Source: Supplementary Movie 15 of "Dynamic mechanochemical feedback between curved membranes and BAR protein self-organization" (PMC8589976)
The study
The authors use a cell-free system, a fluorescent synthetic lipid bilayer supported on a stretchable silicone (PDMS) membrane, to study how the BAR-domain protein Amphiphysin interacts with curved membranes. Slowly stretching and then releasing the support makes excess lipid leave the flat bilayer as tubes or buds. Purified human Amphiphysin 1 is then micro-injected into the buffer above.

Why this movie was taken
It belongs to the experiments on lipid tubes exposed to Amphiphysin; buds may also be in view. Left, green boxes: the lipid channel (rhodamine-labelled lipid). Right, magenta boxes: the same field in the protein channel (Alexa Fluor 488-labelled Amphiphysin). Insets magnify the boxed regions. The hexagon is the fluid bilayer; a lipid monolayer lies outside it. Spinning-disk confocal, focused slightly above the bilayer. The printed clock runs from 0 to 499 s over 302 frames, about 1.7 s apart on average. Scale bar 5 µm. The Amphiphysin concentration and exact injection time are not known for this file.

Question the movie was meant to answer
After Amphiphysin is added, when and where does protein signal appear, and does the shape of the membrane protrusions change over time, and if so how?

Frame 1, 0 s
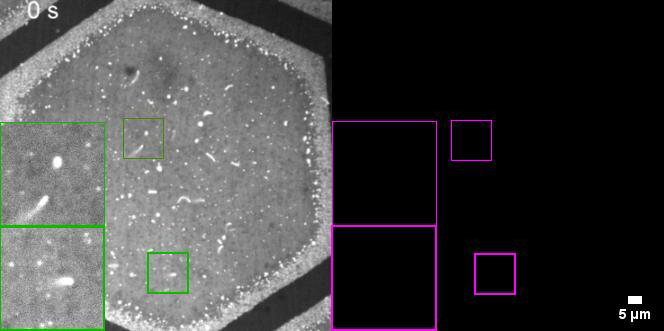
The system is a fluid lipid bilayer adhering to silicone. When the stretched support is released, its area shrinks faster than the lipid can compress, so the excess membrane leaves the plane as tubes or buds, which normally stay connected to the bilayer through a neck. Membrane tension, adhesion, bending stiffness and enclosed water volume together set their shape. Amphiphysin works in endocytosis, where its N-BAR domain dimerises into a crescent that binds negatively charged membrane and inserts amphipathic helices; in other work it sensed curvature at low density and induced tubules at high density [PMC5487894]. The experiment asks which of these it does on protrusions that mechanics has already made.

At this moment the membrane appears shaped by mechanics alone. The rhodamine lipid shows an even bilayer carrying many compact spots, some probably buds and some tubes seen end-on, and several bent, micrometre-long tubes. A large round spot near the centre is a good bud candidate. Both insets hold an elongated protrusion that fades toward one end, probably where the tube leaves the focal plane. Spots crowd along the bilayer's border with the monolayer, so excess lipid also collects there. The Amphiphysin channel is empty, without even camera noise, so it is blank or clipped and cannot by itself prove that protein is absent; the lipid shapes are the baseline for judging later change.

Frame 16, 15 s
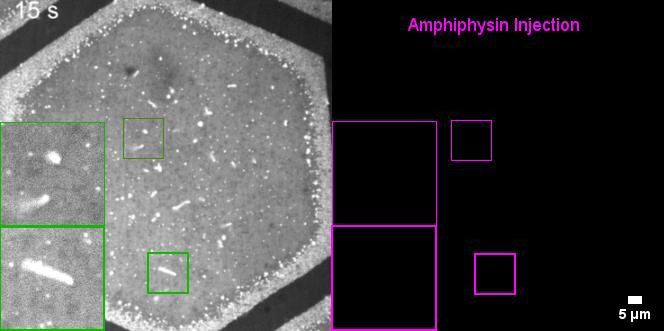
The tubes are writhing as soft, fluctuating filaments, each apparently tethered to the bilayer at one end, as Amphiphysin is only now being injected. In the upper inset one end stays bright and nearly fixed while the fainter remainder swings to new angles within seconds, as expected if thermal motion bends a flexible tube about its anchor. The neighbouring compact spot briefly becomes a short rod and reorients, so it is probably a short tube rather than a round bud. Many smaller spots barely move and could be buds or very short tubes.

The lower tube goes from a short stub to a continuous rod about 7 µm long. Because its far end first appears as a separate spot or faint segment and then joins up, it has probably tilted into the focal plane rather than grown.

The injection label has only just appeared, so it is the timing, more than the still-blank Amphiphysin channel, that makes this motion the likely protein-free baseline: any later stiffening or shape change must exceed it.

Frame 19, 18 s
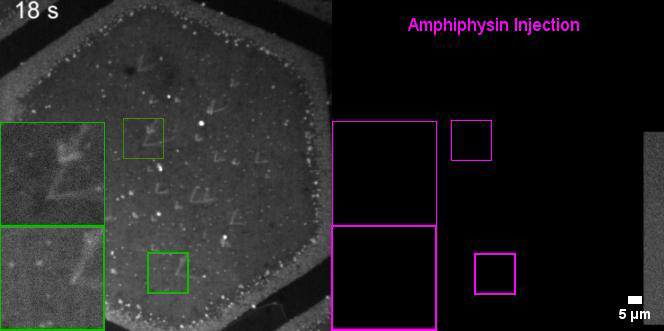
Fluid flow, most likely from the injection, now drives the tubes in place of thermal bending. Within about 3 s, tubes across the whole bilayer swing to the same side, which independent fluctuations would not do. Both inset tubes pivot about bright ends that stay put and now trail in nearly the opposite direction, confirming that one end is anchored while the rest is free.

By 18 s many protrusions form faint Vs with matching orientation. Each is probably one tube caught in two positions as the flow changed direction during the exposure, not a branched tube. The upper inset's compact spot also fans out, supporting a short tube; spots that hold their shape are better bud candidates. Some tubes look longer, probably because flow lays them into focus, though slight pulling of lipid from the bilayer is possible.

Hydrodynamic drag suffices to explain this realignment, but binding cannot be judged: at 16-18 s the protein image is displaced almost wholly out of its panel, so a dark membrane there does not mean unbound protein. The bilayer's frame-to-frame dimming is too abrupt and reversible to mean lipid loss.

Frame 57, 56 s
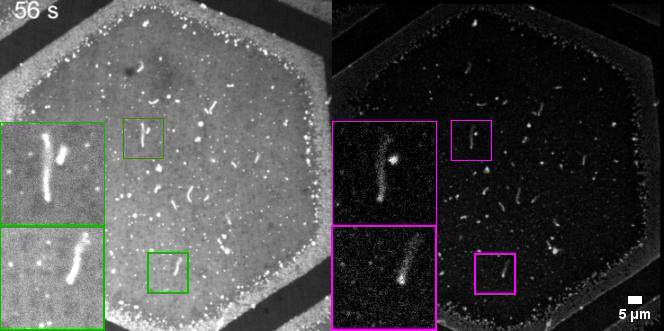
Amphiphysin has reached the membrane and is binding the protrusions. Its signal already lies along both inset tubes and many compact spots at 30 s, the first moment the protein image is properly in its panel, and strengthens steadily through 56 s. The dark panels at 19-29 s and again at 31 s are displaced protein images, so binding began no later than 30 s, within 15 s of the injection label. The flat bilayer stays nearly dark although its lipid is plainly visible, so the extra membrane stacked in a tube cannot easily explain the contrast. The protein probably prefers curved membrane; the flat bilayer is nevertheless slightly above the gap outside the patterned membrane, in keeping with weak binding there.

Binding along the full length suggests a sparse coat still filling from solution, not a rigid scaffold. The lower tube, already carrying protein, curls into a hook at 43 s and straightens by 50 s, and neither inset tube shortens: they stay near 7.5 and 9 µm. The upper pair forms a Y but separates again, so they overlapped without fusing. Their protein and lipid outlines differ at 50 and 56 s, probably because the tubes moved between exposures, so the short tube's compact protein spot is not yet evidence of clustering or remodelling.

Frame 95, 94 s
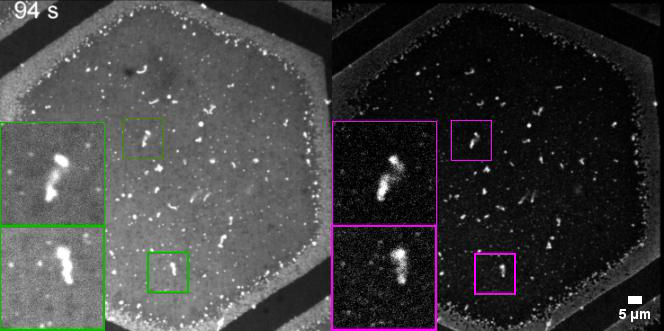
Amphiphysin keeps accumulating on the protrusions while the tubes shorten and thicken from the slender filaments of the baseline. Protein signal strengthens on both inset tubes and on many spots, while the flat bilayer stays near-dark, which supports curvature-preferring binding.

The lower tube kinks at 62 s, collapses into a compact mass by 69-75 s, then reopens as a short, lumpy rod, its typical span falling from about 7.5 to 4 µm. Reopening means that folding or tilting explains part of the collapse, but neither inset tube regains its 56 s length by 94 s. The upper tube goes from smooth curves to sharp kinks. A shorter, wider body can hold the same membrane with more water, so the tubes may be relaxing toward buds. In a protein-free sequence from the same study tubes also shorten toward buds over one to two minutes, so shortening alone need not be the work of Amphiphysin. Bound protein may account for the uneven width, although a folded, blurred tube could look similar.

The upper tubes touch from 88 s, but fusion is not shown. Tubes elsewhere still bend freely, so a rigid scaffold has not generally formed.

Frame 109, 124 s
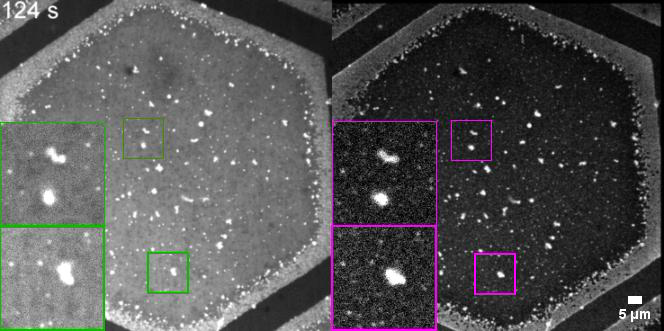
The Amphiphysin-bearing protrusions are becoming shorter and stubbier across the bilayer, although they remain mobile: the number seen longer than 4 µm falls to about half that before 60 s. The lower tube still opens into a bent rod about 5 µm long at 99 s, is compact at 103 and 109 s, fans out in the protein channel at 118 s, probably from movement during exposure, and is compact again at 124 s. The upper pair separates cleanly, so their contact was not fusion. The longer of the two is a rod at 109 s, an L with one bright end at 118 s and a spot by 124 s. That last step is fast enough to be tilting or folding, but it does not explain the fall across the field. Passive relaxation of tubes toward buds would produce the same trend without protein.

One tube in the middle of the bilayer still opens into a bent filament, so the response is uneven, perhaps reflecting tube size.

Signal over the flat bilayer and surrounding monolayer also rises by 124 s. It rises over the gap between patterned membranes too, so part is haze or protein in solution; the excess over that gap points to weaker binding on flatter membrane, and protrusions remain much brighter.

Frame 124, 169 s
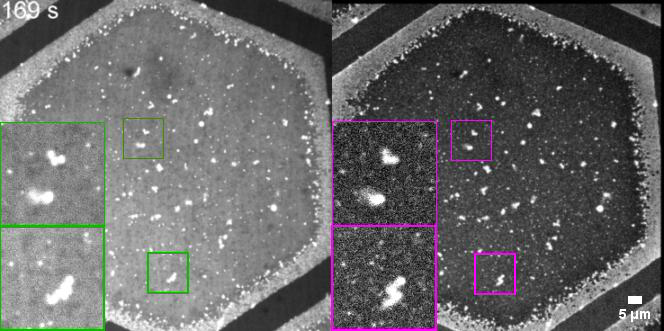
Amphiphysin-coated tubes are now short, thick-looking and lumpy, and the shortening is lasting even though they still bend. In the upper inset, the tube that had become a spot opens into a rod by 139 s and reaches about 5.5 µm at 154 s, so its collapse at 124 s was partly tilting or folding, but it stays well below its early 9 µm. The lower tube goes from compact to lobed, then to a 4-5 µm bar, and is a kinked, uneven rod at 169 s, against 7.5 µm at first. No protrusion in the field now opens beyond about 6 µm. Their outlines are roughly twice as wide as the early filaments, as expected if a tube relaxes toward a bud by gaining width as it loses length, although bright signal exaggerates width.

The short upper tube looks beaded in lipid at 148 s, but motion blur could mimic lobes, and Amphiphysin covers whole protrusions at this resolution. The round bud near the centre carries protein yet stays round.

Protein signal over the flat bilayer stays raised and speckled, in keeping with weaker binding there. A large round spot appears abruptly from a diffuse haze, probably drifting in rather than growing from a tube.

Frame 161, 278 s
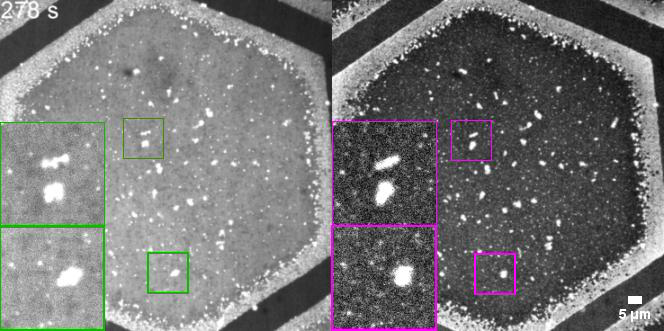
The round, Amphiphysin-coated bud near the bilayer's centre now sprouts a thin tube, the clearest reshaping so far. It is a fixed, compact spot until 184 s, puts out a short projection at 187 s, and carries a thin tail in both lipid and protein from about 216 s; bud plus tail spans roughly 4-5 µm by 233-275 s, with the tail curved at 260 s. Growth from a bud that had not moved for three minutes is hard to explain by tilting. Accumulating Amphiphysin probably favours narrow, highly curved membrane and draws lipid out of the wide bud, so tube and bulge coexist.

The inset tubes meanwhile spend all this time as compact, stubby bodies. The lower one stays within about 4.5 µm, opens at 260 s into two faint lobes in lipid and a short bar in protein, then closes again by 278 s. A wider, shorter body holding the same membrane explains this better than repeated folding. The coat has not made them rigid: they pivot and reopen. The short upper tube again looks beaded in lipid at 278 s while its protein outline is smooth, so separate protein domains remain unproven.

Small protein spots become clearer across the bilayer. The large round spot turns hazy at 187 s and is gone by 203 s, supporting a drifting object.

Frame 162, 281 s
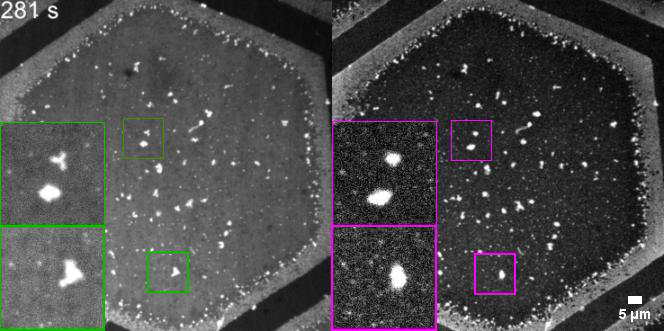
The Amphiphysin-coated protrusions keep moving and refolding, with no new lasting shape change over these 3 s. In the upper inset, the short tube goes from a rod to a small Y in lipid and a single compact spot in protein, while its stubby neighbour stays compact but turns its long axis. The lower tube changes from a compact mass to three lobes in lipid, yet is a smooth oval in protein.

Lobes that rearrange this quickly and lack a protein counterpart are better explained by a short, bent body moving during or between exposures than by stable protein domains or true branching. This weakens the beaded look at 278 s as evidence for domains.

Near the bilayer's centre, the thin tube sprouting from the round bud now shows sharply in both channels, bud and tube together spanning about 7 µm. So large a step in 3 s is probably the tube coming into better view, but it continues growth already under way for a minute and a half. Amphiphysin covers its visible length. The simultaneous dimming is almost equal over the bilayer and over the gap outside it, so it is an imaging change, not unbinding.

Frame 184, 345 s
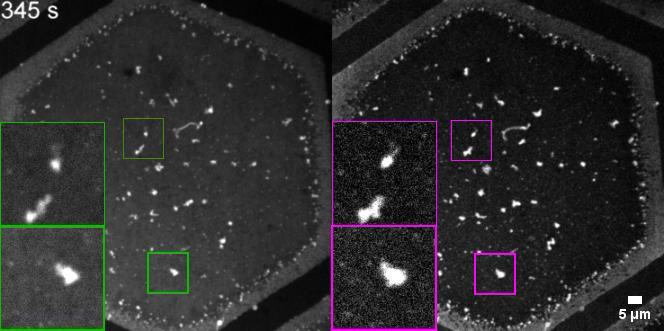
The thin Amphiphysin-coated tube growing from the central bud keeps lengthening at the bud's expense. Bud and tube together go from about 7 µm at 281 s to over 11 µm by 303 s, roughly 0.2 µm per second, and reach about 12 µm by 345 s, while the bud dwindles to a small bright end. The tube hooks and straightens about that fixed end, so it is flexible and probably anchored there. Its lipid signal is about half to two-thirds that of the early filaments, in keeping with a narrower tube, although bleaching and focus could contribute. Amphiphysin has thus probably turned a bud into a thin tube by favouring high curvature.

Similar arms begin on the stubby inset bodies. The lower one opens into a curved bar about 4 µm long at 300 s, shows a compact body with a short arm at 312 s, and stays compact with a small projection to 345 s. The upper short tube puts out a fainter, thinner arm from a bright body at 333 s, visible in lipid and protein, and much of that arm has faded by 345 s. Its neighbour unfolds into a lumpy rod. Arms here could still be tilting through focus, but the sustained growth at the centre makes true protrusion more likely. Both channels dim together, so this is probably imaging-related rather than unbinding.

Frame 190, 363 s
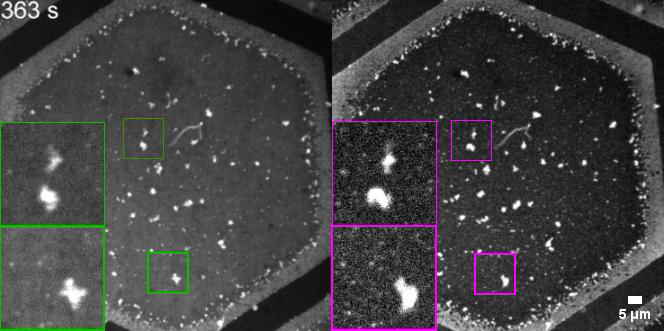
The bud near the centre has now been almost wholly drawn out into thin, Amphiphysin-coated tube, and a second arm has appeared. The main arm reaches about 13 µm by 363 s. From 351 s a shorter arm leaves the same bright end, in both lipid and protein, and moves independently of the first, so this is probably real branching rather than a fold. The bright end itself loses much of its lipid between 345 and 363 s, as expected if bud membrane feeds the arms. Both arms bend freely, so the coat is not rigid.

The lower inset protrusion stays within about 3-4.7 µm as it cycles from compact to lobed, hooked and, by 363 s, cross-like in lipid, whereas it began as a filament about 7 µm long. Because lobes recur, and appear in protein as well at 348, 357 and 360 s, the body is probably truly uneven, perhaps a wide bulge with short coated arms. Protein shows no cross at 363 s, so branching remains unproven there. The upper pair likewise alternates between rods, bent shapes and compact bodies without fusing.

Bilayer and monolayer brighten again in both channels, supporting an imaging cause for the earlier dimming.

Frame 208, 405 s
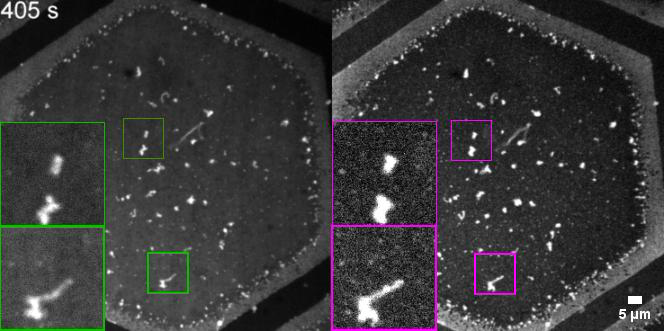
The lower Amphiphysin-coated protrusion has put out a thin stalk from its compact body, the same bulge-plus-tube form as the central bud. It is compact at 372 s and blurred at 381 s, shows a thin arm in lipid and protein at 387 s, and by 399 s has a lobed body and a narrow arm 4-5 µm long, retained through 405 s. The arm's tip stays near where the compact body sat while the body swings, so the stalk is probably the anchored part and the bulge the free end. Overall it again spans about 7 µm, but after more than three minutes without reaching that length and with a stalk narrower than its bulge: this is new thin tube, not the old filament unfolding. Amphiphysin probably favours narrow segments, leaving excess lipid and water in the bulge, though both carry protein.

At 390 s the upper short tube likewise appears as two blobs joined by a thread, then looks compact again. Another formerly compact spot nearer the bilayer's edge now shows a thin, curling tube from about 372 s, so the change is spreading. The central tube keeps two thin arms leaving one anchor; both remain flexible.

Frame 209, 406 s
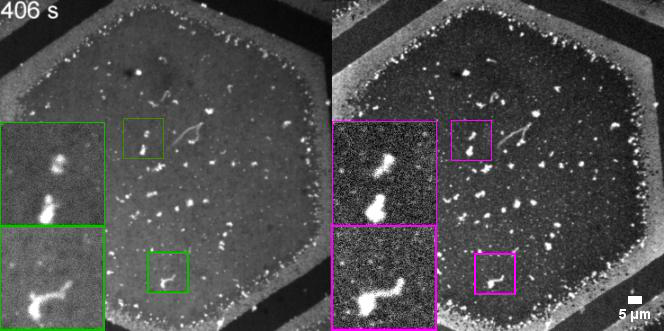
The Amphiphysin-coated protrusions keep their bulge-and-stalk form while bending, so the narrow stretches are not rigid rods. In the lower protrusion the stalk was nearly straight at 405 s; about a second later it curves and turns up sharply near its tip in both lipid and protein, while the tip and the lobed body stay almost in place. Thermal bending of a still-flexible coated tube probably explains this, and it argues against the stalk being locked straight by a continuous stiff scaffold.

The upper pair now shows similar unevenness: the larger protrusion goes from kinked to pear-shaped, with a wide base and narrower end, and the shorter one has a bright head and thinner tail, again in both channels. Matching outlines favour real differences in width, although tilt through focus could contribute. Amphiphysin covers wide and narrow parts alike, so separate protein domains remain unproven. The long central tube also bends, and its fork is the second thin arm leaving the same anchor, a persistent branch rather than overlap.

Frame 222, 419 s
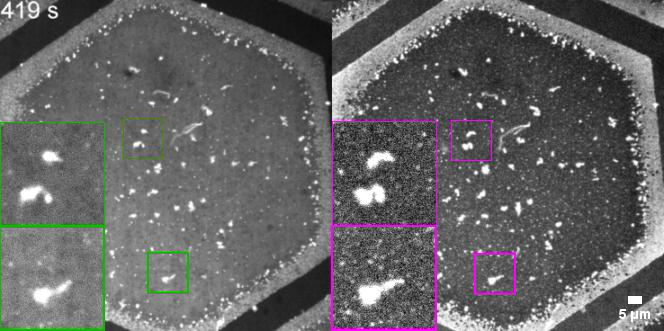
The Amphiphysin-coated protrusions keep returning to a bulge joined to a thinner arm, so unevenness now looks like a lasting property rather than a passing fold. In the lower protrusion the stalk arches strongly at 408-410 s, so it is still flexible, then stays nearly straight from 412 to 419 s while the lobed body rounds up. This form has recurred in lipid and protein for about 20 s. The stalk tip holds its place as the body shifts, in keeping with anchoring there; the forked tip at 417 s is gone by 419 s, so it was probably movement rather than branching.

In the upper pair, the shorter protrusion shows a bulge with a thin tail at 412-415 s, and the larger one becomes two blobs joined by a bridge at 419 s. Amphiphysin probably favours narrow segments while lipid and water gather in bulges, though radius is unresolved. The central bud is by now nearly all thin tube while the inset bodies keep large bulges, so protrusions are at different stages of the same change, perhaps because of starting size.

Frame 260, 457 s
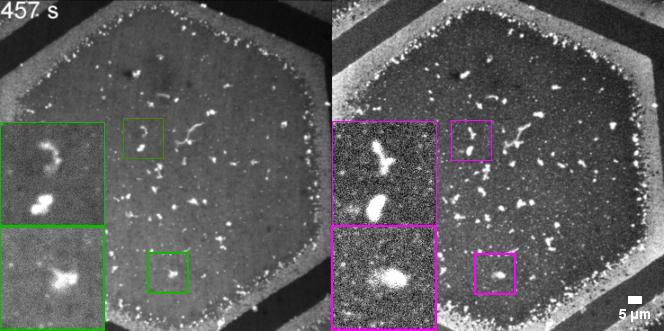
The Amphiphysin-coated protrusions keep rearranging bulges and narrow segments without settling into a rigid shape. The lower protrusion swings about while keeping a bulge and thinner arm, becomes two blobs joined by a narrow bridge at 438 s, and then forks in both lipid and protein at 444 and 451 s. A sharply folded stalk probably explains the fork, but a real branch is now harder to dismiss. By 457 s it is compact, cross-like in lipid but oval in protein, so the bulge-and-stalk arrangement is less lasting than I suggested.

In the upper pair, the larger protrusion extends a thin arm with a small terminal swelling at 425 s and opens into a curved chain of swellings at 444 s, supporting repeated changes in tube width. Its neighbour alternates between hooks, rods and a thin arc. Amphiphysin covers both wide and narrow parts, so protein sorting remains unproven. The central tube bunches at 438 s and reopens, still about 10 µm long: it folded rather than retracted.

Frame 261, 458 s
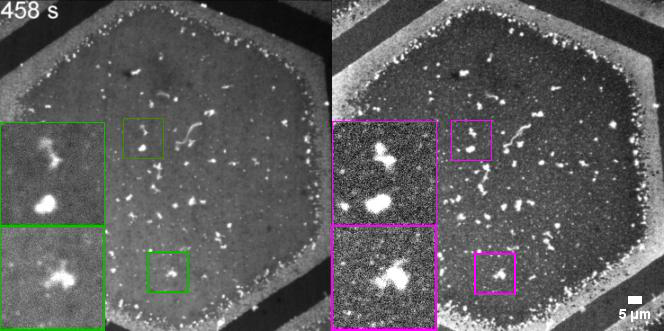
The Amphiphysin-coated protrusions refold within about a second, so the coat still leaves them flexible; so short an interval shows motion rather than new remodelling. The lower protrusion goes from a smooth oval in protein to a lobed body with a faint arm, and its lipid now has a roughly similar outline. That suggests the same uneven, folded body opening up, not fresh growth or branching.

In the upper inset, the thinner protrusion was a smooth arc in lipid but a Y in protein at 457 s, probably because it moved between the two exposures. By 458 s both channels show swellings joined by a narrower bridge, while its compact neighbour turns its long axis.

Just below that inset, swellings in the protein channel line up along a thin thread, spanning about 10 µm. This could be a beaded coated tube swinging into focus, but the lipid shows only part of it, so neighbouring protrusions touching remains possible. The central tube stays long and slender.

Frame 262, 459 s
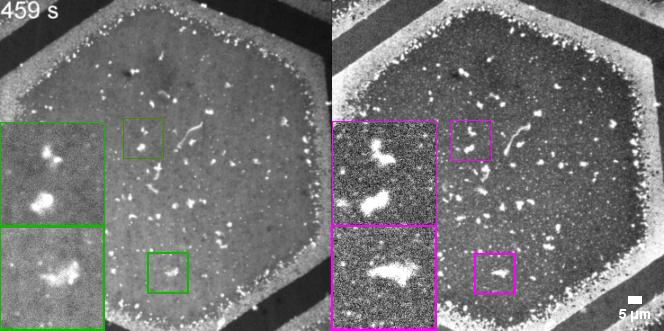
The Amphiphysin-coated protrusions continue to bend and turn, and this one-second step shows flexibility rather than new remodelling. The lower protrusion opens from a lobed mass into a body tapering to one side in protein, with a lumpy, elongated outline in lipid. The faint arm seen a second ago is now at most a short projection, so it was probably part of a folded or moving body rather than a stable branch. In the upper inset, the thinner protrusion keeps two swellings joined by a narrower bridge in protein and two adjoining swellings in lipid, so this unevenness outlasts one exposure. Its neighbour lengthens into a slightly waisted rod in protein.

Just below, the apparent beaded thread now shows as two bodies with a clear gap in protein. My suggestion of a single 10 µm beaded tube is therefore weaker: two neighbouring protrusions had probably touched, although a linking segment could have left focus. The central tube stays long and slender, with a thicker-looking end in protein that may be a fold.

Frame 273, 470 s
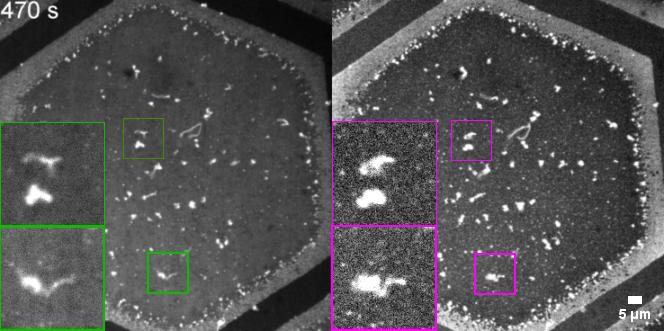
The Amphiphysin-coated lower protrusion reopens into a bulge with a thinner arm, so this uneven form persists behind its compact appearances. It is compact at 461 s, leaves mainly a small spot and haze at 463 s, curves into an arc at 466 s, and by 468-470 s shows the bulge and arm in lipid and protein. The arm's tip settles near the earlier spot while the bulge swings, supporting my view that the arm end is anchored. At 470 s the lipid also shows a faint thin segment beyond the bulge, so the bulge may sit along a tube about 7 µm long, or carry a second arm, with the protein dense enough elsewhere to keep narrow stretches narrow; motion blur could mimic this.

In the upper pair, the thinner protrusion goes from a bent body to a slender arch, while its neighbour stays stubby and lobed. Just below them, two more coated protrusions now carry thin tails. The apparent loop in the central tube at 470 s is more likely its two thin arms, which leave the same end and have crossed, than one tube folded back: both are coated and flexible.

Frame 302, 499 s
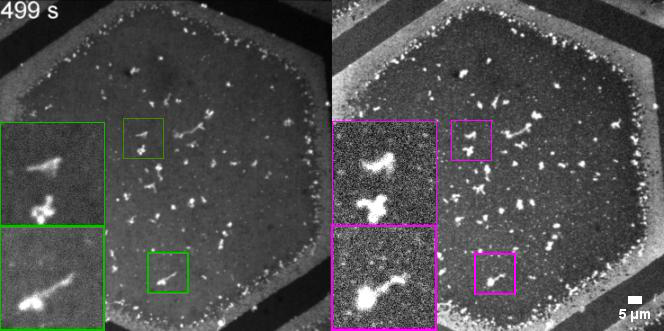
The Amphiphysin-coated lower protrusion now holds its bulge-and-stalk form for the whole half minute, the longest such run so far. The stalk straightens by 480 s, zigzags at 489 s and straightens again, while its tip, often slightly swollen, stays put and the bulge swings. At 499 s both channels show a bulge, a thin stalk and a total length of 7-8 µm. That matches the early filament in length but not in form: the filament first shortened into a wide body, and a narrower tube has since grown out of it, with dense Amphiphysin favouring the narrow stretch and excess lipid and water left in the bulge.

In the upper pair, the thinner protrusion curls, hooks against its neighbour at 484 s and separates without fusing. The neighbour goes from oval to three- or four-lobed in lipid and protein from 489 s, so clustered swellings or short arms are likely, though tight folding is possible. The central protrusion, once a round bud, is now almost wholly thin coated tube about 10 µm long and still flexible. Thin tubes, tails and lobes are now common across the field: remodelling is widespread but at different stages, without a rigid scaffold or visible protein sorting.

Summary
Compressing the supported bilayer stores excess lipid in tubes and buds, whose shape depends on tension, adhesion, bending stiffness and trapped water. At 0-15 s tubes writhe about anchored ends; by 18 s flow, probably from the injection, swings them to one side. Amphiphysin lies along tubes and on compact spots by 30 s and strengthens, while the flat bilayer stays nearly dark, in keeping with a preference for curved membrane. From 60 to 125 s the filaments shorten and thicken: the inset tubes fall from about 7.5 and 9 µm to 4-5 µm, and from 125 to 280 s almost nothing in the field exceeds 6 µm. Then thin tubes emerge. A round bud near the centre, unmoved for three minutes, sprouts at 187 s, spans over 11 µm by 303 s, gains a second arm from 351 s and is nearly used up. The lower inset body follows with a thin stalk from 387 s, held from 470 to 499 s, and others grow tails or lobes. Dense Amphiphysin probably favours narrow tube, drawing lipid from bulges that coexist with it. Coated tubes stay flexible.

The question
The movie answers this largely. Protein is on tubes and many spots by 30 s, within 15 s of the injection label; the exact onset is hidden because the channel is blank or its image displaced until then and again at 31 s. Signal then strengthens, and from about 110-170 s weaker signal also rises over the flat bilayer and monolayer, only partly explained by haze. Shape changes in two phases: long filaments become short, wide bodies (60-280 s), then buds and bodies put out thin, sometimes branched tubes (from 187 s, widespread after 300 s). The first phase need not involve protein, since tubes in the study's protein-free movie also shorten toward buds. The second is probably due to Amphiphysin: no sprouting like this was seen in the protein-free sequence, whereas another movie, with 0.5 µM Amphiphysin, shows thin tubes growing from round buds within tens of seconds. The movie does not show tube radius, protein density or protein sorting, because bright structures saturate.

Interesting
1. The central bud waits about 150 s after protein arrives, then sprouts within one 3 s frame. Reshaping may need a threshold coverage at which the protein packs or orders. The event is certain, the cause moderate. Calibrated protein-to-lipid ratios on single buds, across several Amphiphysin concentrations, would test it.

2. The central tube carries two arms from one anchor, moving independently from 351 s. Thin tubes may nucleate at more than one site on a bud. Fairly high confidence in the branch, which persists in both channels; lobes on the inset bodies (444-451 s, 499 s) could be shorter arms or folds. Fast three-dimensional imaging or electron microscopy after fixation could decide.

3. Narrow tube and wide bulge coexist for many seconds, and in the lower protrusion the stalk's tip stays put while the bulge swings (399-405 s, 470-499 s). Enclosed water or limited protein may stop complete conversion. Moderate confidence: tilt could mislead. Photobleaching the bulge would test lipid exchange, and a mutant lacking the amphipathic helix the mechanism.

